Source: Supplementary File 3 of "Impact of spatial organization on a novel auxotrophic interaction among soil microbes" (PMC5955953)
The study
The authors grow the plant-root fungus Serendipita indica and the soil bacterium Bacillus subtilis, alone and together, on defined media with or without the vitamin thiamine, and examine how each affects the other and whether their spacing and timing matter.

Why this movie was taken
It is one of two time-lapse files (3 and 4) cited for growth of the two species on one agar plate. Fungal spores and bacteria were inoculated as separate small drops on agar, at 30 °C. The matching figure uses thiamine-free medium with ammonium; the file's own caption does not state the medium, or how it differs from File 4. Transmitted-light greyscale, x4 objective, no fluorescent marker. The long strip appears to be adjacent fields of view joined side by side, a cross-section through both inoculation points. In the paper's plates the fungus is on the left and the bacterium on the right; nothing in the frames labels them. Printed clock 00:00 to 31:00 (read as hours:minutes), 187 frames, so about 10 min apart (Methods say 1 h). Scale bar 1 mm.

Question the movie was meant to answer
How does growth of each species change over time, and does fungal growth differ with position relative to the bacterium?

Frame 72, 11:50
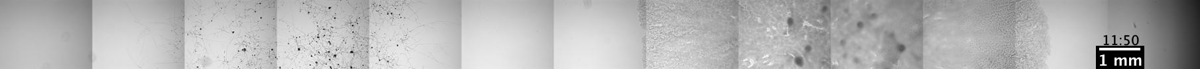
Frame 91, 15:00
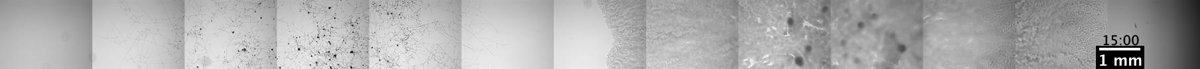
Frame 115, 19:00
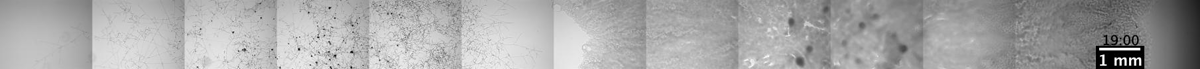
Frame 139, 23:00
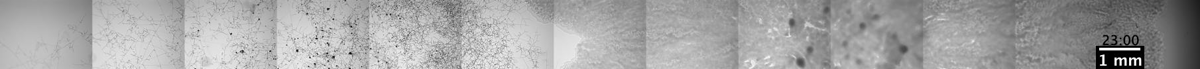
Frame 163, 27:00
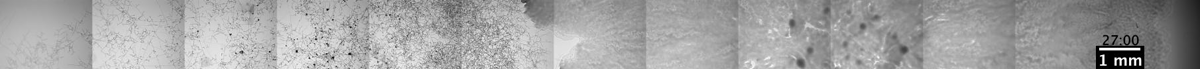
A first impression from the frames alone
Hyphal density follows the side facing the bacteria, not spore density. The notes keep uneven spore placement as a partial explanation for the dense facing mycelium. The central field of the patch holds the most spores and clumps, yet its mycelium stays moderate to 31:00. The next field toward the bacteria holds fewer spores, and only in its near part, but fills with a mesh that continues past the last spores. If branching simply scaled with founding spores, the centre should be densest. This strengthens the case for an external, bacteria-side cue (inference). Crowded spores could also deplete the centre, and focus differs somewhat between fields.

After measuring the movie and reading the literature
Fungus thickens facing bacteria, not where spores crowd
In one film on vitamin B1-free agar, a soil fungus grew first where its spores were dense, but from about 15 hours its thickest mycelium formed on nearly spore-free agar facing a bacterial colony; the source paper already plots this, and the film with the vitamin added lacks the bias.

The question is whether this fungus becomes dense where many spores were placed or where it faces bacteria. In the one film of this condition, both happen in sequence.

For the first half-day spores decide: hyphal gain tracks local spore count at frames 60 and 72 (rank correlation 0.96). Growth in the patch then slows while the side facing the bacteria keeps filling. The band beyond the last spores overtakes the patch middle at 15.0 h. In mirrored tiles just outside the patch, the facing side is denser in 12 of 12 at frames 128, 160 and 187. The densest mycelium stands where no spores were counted. So the observation holds, but frame 72 is too early a start.

An ordinary edge effect could contribute: the centre slows, and at the most sensitive threshold the far edge slightly exceeds the middle. It cannot by itself explain why facing and far edges differ. Faulty focus is unlikely, because the same measurement finds dense hyphae on the far side of File 4.

What causes the bias was not seen directly. Missing are replicate films, a uniform spore lawn and bacteria unable to make thiamine, and the authors could not measure thiamine on plates. Two comparisons favour thiamine. In File 4, with thiamine in the agar, the facing side wins only 7 of 12 tiles by cover and 1 of 12 by darkening. In the paper's Fig. S1, a thiamine block without bacteria skews growth towards itself. Against thiamine as the whole story, bacterial supernatant adds growth even when thiamine is present (Fig. 5), and File 4's facing margin starts slightly earlier. Fungus alone is weak support: its centre is densest, but gain since the first frame is nearly flat.

The source paper already contains the result. Fig. 4b plots Left, Centre and Right for this film; Right crosses Centre near 950 min and ends about three times higher, above a strip where the spores lie mainly in the Centre bracket. The text offers the thiamine gradient. What remains is confirmation: a spore count, a mirrored-margin test and a File 4 comparison. The text cites File 4 with File 3 for faster near-side growth; File 4 does not end denser there.

The nearest separate paper shows B. subtilis supplying thiamine to Aspergillus, making the supply plausible. Overall: real in this film, sensibly interpreted, already in print, and of low interest.

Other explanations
1. Spore density alone: 0.03. For: frames 60-72. Against: the densest late mycelium is beyond the spores; in interior tiles the spore effect is 1.6 [-1.3, 5.3] at frame 160 while position stays 6.0 [2.0, 9.3].
2. Edge effect or depleted centre as sole cause: under 0.1; plausible contributor. For: the centre slows (a check plot); far edge equals or exceeds the middle at the lowest threshold; in File 1 hyphal gain since frame 1 is nearly flat across the patch (25, 33, 33, 27, 29, 22), so its dense centre partly reflects spores and hyphae present at frame 1. Against: facing beats far in 12 of 12 tiles.
3. Another bacterial product or condition as main cause: about 0.15. For: Fig. 5 supernatant with thiamine. Against: the final bias is absent with thiamine (File 4) and a thiamine block alone reproduces it (Fig. S1).
4. Focus or illumination: under 0.05. Against: same pipeline finds 74.9% cover in File 4's far band; contrast is visible by eye.
5. Off-centre or uneven spore quality: about 0.05. For: in-patch bias at frames 60-72 in interior tiles. Against: does not predict the spore-free margin or the File 4 result.

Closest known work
Nearest: PMC5955953 (source, opened: text passages, Figs 4-6, supplement). Same movie, regions, early-Centre then Right curve, and gradient explanation. Left over: a spore count, the mirrored-margin test and the File 4 comparison, which are confirmations.
PMC7574024 (opened passages): B. subtilis supplies thiamine to Aspergillus nidulans, shown with a bacterial thiamine mutant and (abstract) isotope labelling; bacteria travel along hyphae of a non-auxotrophic fungus; no spore-density comparison seen.
PMC7038203 (opened passages): colony portion of P. indica facing bacteria measured; Azotobacter stimulates, a Streptomyces inhibits; thiamine not seen.
PMC11440039 (opened passages): same two species, nitrogen sharing through ammonia; no spatial density result seen.
PMC6930893 (search abstract only): some Bacillus isolates negatively affect S. indica.

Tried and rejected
- Spore and position regression as sole evidence: rejected. In File 4 the coarse-bin version also gives a position effect mid-movie (12.2 at frame 128), so it does not discriminate; mirrored tiles do.
- Hyphae per spore: undefined in spore-free agar.
- Frame 72 as start: rejected.
- Fungus-alone File 1 as proof of a growth peak at the centre: withdrawn; cover is densest there but gain since frame 1 is nearly flat.
- Middle third always above far margin: withdrawn; depends on threshold.
- Focus and vignetting: rejected with File 4 as positive control.
- Four literature searches found no separate report of a spore-density comparison.

